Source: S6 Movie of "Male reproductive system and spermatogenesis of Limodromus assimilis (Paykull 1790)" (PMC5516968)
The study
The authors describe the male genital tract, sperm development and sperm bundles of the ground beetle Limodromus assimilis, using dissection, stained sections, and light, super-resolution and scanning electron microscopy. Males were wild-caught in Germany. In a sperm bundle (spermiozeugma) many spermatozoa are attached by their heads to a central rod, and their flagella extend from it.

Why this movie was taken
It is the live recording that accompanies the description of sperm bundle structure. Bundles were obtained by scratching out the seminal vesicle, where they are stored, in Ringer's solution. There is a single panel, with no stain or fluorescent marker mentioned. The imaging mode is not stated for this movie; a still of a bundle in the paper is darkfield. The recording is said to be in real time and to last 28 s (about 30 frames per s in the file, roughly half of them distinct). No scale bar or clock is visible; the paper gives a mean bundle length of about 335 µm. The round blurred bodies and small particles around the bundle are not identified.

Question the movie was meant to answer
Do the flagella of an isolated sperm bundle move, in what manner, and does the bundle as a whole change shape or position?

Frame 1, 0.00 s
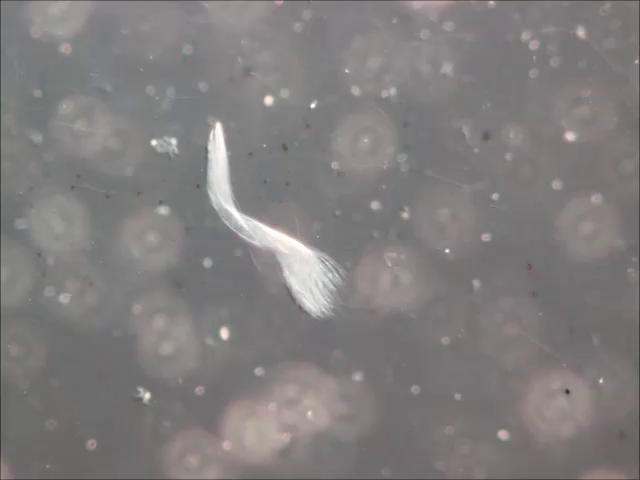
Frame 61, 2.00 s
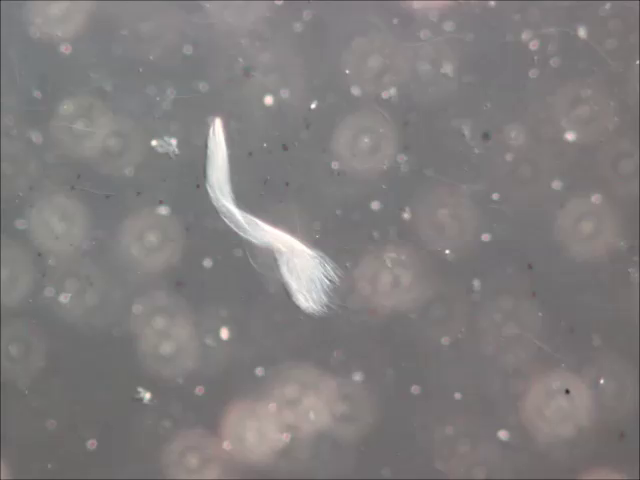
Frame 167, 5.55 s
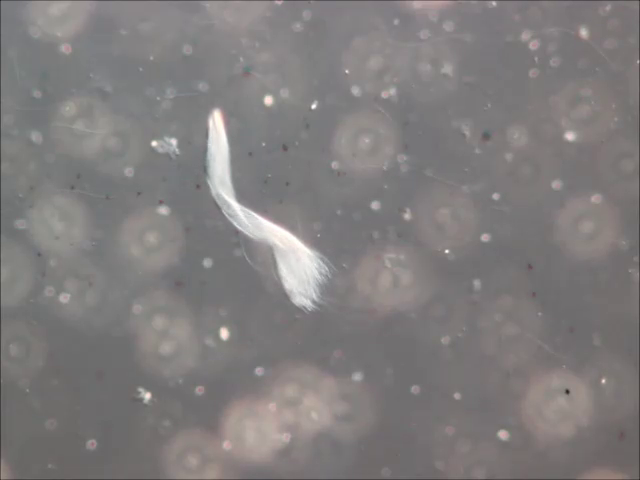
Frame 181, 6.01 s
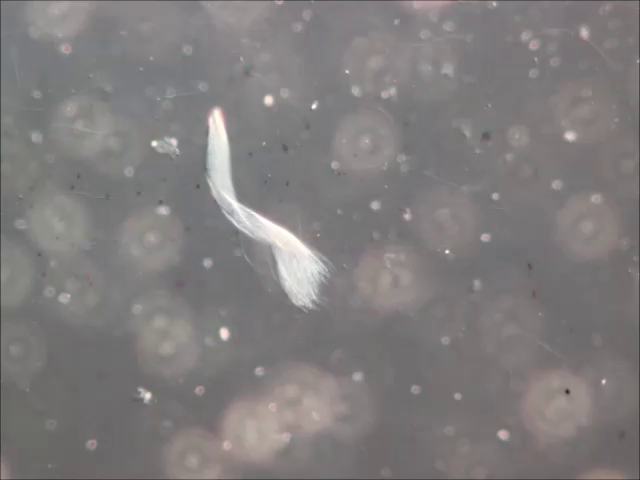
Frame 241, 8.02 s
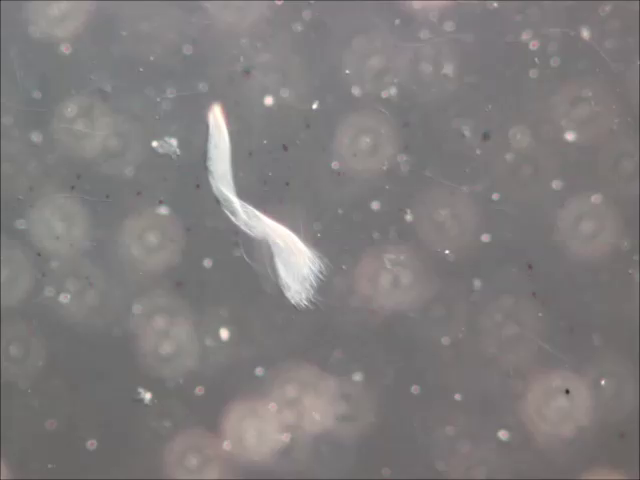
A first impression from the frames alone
Flagellar activity is visible on one flank only and stays on that side for the whole recording. Seen in frames: one flank ripples in small irregular patches and later has a ragged edge (for example near 16.8 and 24.8 s), while the opposite flank stays smooth and nearly still even where equally sharp early on. Inference: the sheaf may be a sheet with a free margin on one side and a folded or bound margin on the other, or flagella on the two sides may beat in different planes. If thrust is really one-sided it could also produce a turning moment and contribute to the steady lean of the front. The active side staying put also argues against a full roll of the team in 28 s. The background describes flagella extending from a central rod and predicts no such left-right difference.

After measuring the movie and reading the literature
Sperm bundle's ripple looks stronger on one side
In the one swimming beetle sperm bundle filmed, visible rippling is stronger along one side of the front and middle in all 14 two-second stretches, but both sides ripple at the tail, and one camera view cannot show whether the flagella truly beat on one side only.

What cannot be settled comes first. This is one bundle seen from one direction, at about 15 distinct frames per second, with a focus change halfway. No other movie of the paper shows a live bundle, so neither repetition nor cause could be tested.

A sperm bundle of this ground beetle is a sheaf of up to about 200 spermatozoa held by their heads on a flattened rod, flagella trailing. The first reader saw ripple on one flank only.

A side difference is there. After straightening the bundle and removing slow motion, the image-left flank of the front and middle is more active than the right in 14 of 14 two-second segments, by about 1.2-3.0. In the first 14 s both front edges are equally sharp, so blur alone does not make it. Matching for brightness and gradient lowers the excess to 1.1-1.9, still present in 14 of 14.

'One flank only' is too strong. The right side ripples as much as the left where the flagella fan out at the tail in the opening seconds, and activity grades across the bundle, left > centre > right, in 13 of 14 segments. Some measurements run against the finding: at keyframes, where compression carries least history, the flanks are much closer and the right equals or exceeds the left in 4 of 13; one-second differences are larger on the right, probably through drift of its sharp border.

The pattern does not ride with the body. It slips back 10 px for 28 px of advance early, and 38 px for 29 px late; the width profile slips back 7 and 27 px. Activity thus roughly follows the twisted outline. This undercuts the argument that a constant side excludes rolling, but it does not exclude a structural margin.

I favour, at about 50%, viewing geometry: a twisted, unevenly packed sheaf whose loose flagella face the camera on one side, while those on the bright border run packed and parallel. The X-shaped crossing and waists fit this. Against it, local texture predicts activity weakly, and late in the movie both flanks have similar texture but not similar activity. True one-sided freedom or beat plane is about 30%; Fig 4J and 4L, with flagella and heads on both sides, speak against it. Optics and compression make up about 20%. The proposed turning moment is untested.

The paper text I read and its bundle figure report no side difference. The nearest paper opened, on Carabus, concerns one-sided attachment in fixed material and describes rod-bearing carabids as carrying sperm on any side. What remains new is a measured visible asymmetry in one bundle, of unknown cause.

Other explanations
1. True structural one-sidedness (free margin versus bound or folded margin, or different beat planes), about 30%. FOR: same side in 14 of 14 segments; equal edge sharpness early; left bias with equal texture late; smooth bright right border; the rod is flattened (13-15 by 24 µm). AGAINST: Fig 4J shows loose flagella on both sides and Fig 4L heads along both margins of the rod, in other bundles; tail active on both sides. The slip of the pattern does not exclude it, because the bundle's shape slips too.
2. Optics and compression with little biology, about 20%. FOR: near-equal keyframe jumps, with right >= left in 4 of 13; particle shadow dipole to the left early (-0.98 +/- 0.28 px; none measurable late, few particles); dark undershoot outside the right edge 4.6 vs 0.4 grey levels early. AGAINST: right-hand tail flagella ripple in the same frames; edges equally sharp; bias persists across a focus change.
3. One-sided thrust turning the front: untestable with one bundle and one lean.
4. A constant side as evidence against rolling: not supported. The width profile slips backward along the body (7 px, then 27 px), which allows a partial screw motion, and the paper reports spiral movement. A full turn is not shown either; a focus change confounds the late slip.

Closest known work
Nearest opened: PMC11594339 (passages), Carabus lefebvrei. Sperm attach to one side only of young caps and, citing others, along one side of the rod in the whirligig Gyretes, but on any side of the rod in Harpalus and other carabids, with the source paper among those cited. Same: one-sided versus all-round conjugates. Differs: fixed ultrastructure, no motion; all-round attachment is what it expects for rod-bearing carabids. PMC5516968 (source, opened): coordinated beating and spiral motion, not sidedness. PMC3316625 (passages): viability of paired diving-beetle sperm, no sidedness in the passages read. PMC4354980, PMC8387022, PMC11809349 (search listings only): asymmetric beating and rolling of single sperm. What is left as new: a measured left-right difference in visible ripple on one live bundle, cause unknown. The search reaches open papers only.

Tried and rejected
Keyframe artefact as full cause: jumps every 60 frames excluded, bias remains, though keyframe jumps themselves are nearly balanced. Saturation: fewer than 180 pixels at or above 250 in the crop. Defocus as full early cause: edges equally sharp. Local texture as full cause: fails late in the movie. My own first reading that a backward-slipping pattern disproves a structural margin: dropped, because the width profile slips nearly as much. Travelling wave: kymographs show irregular patches and no clean propagation at about 15 distinct frames per s, so beat frequency and direction cannot be read. One-second differences are larger on the right in 12 of 13 segments, which runs against the finding; I attribute this to slow drift of the sharp right border but did not prove it. Automatic waist tracks that hit search limits (second waist after frame 541, first waist at 781) were not used.

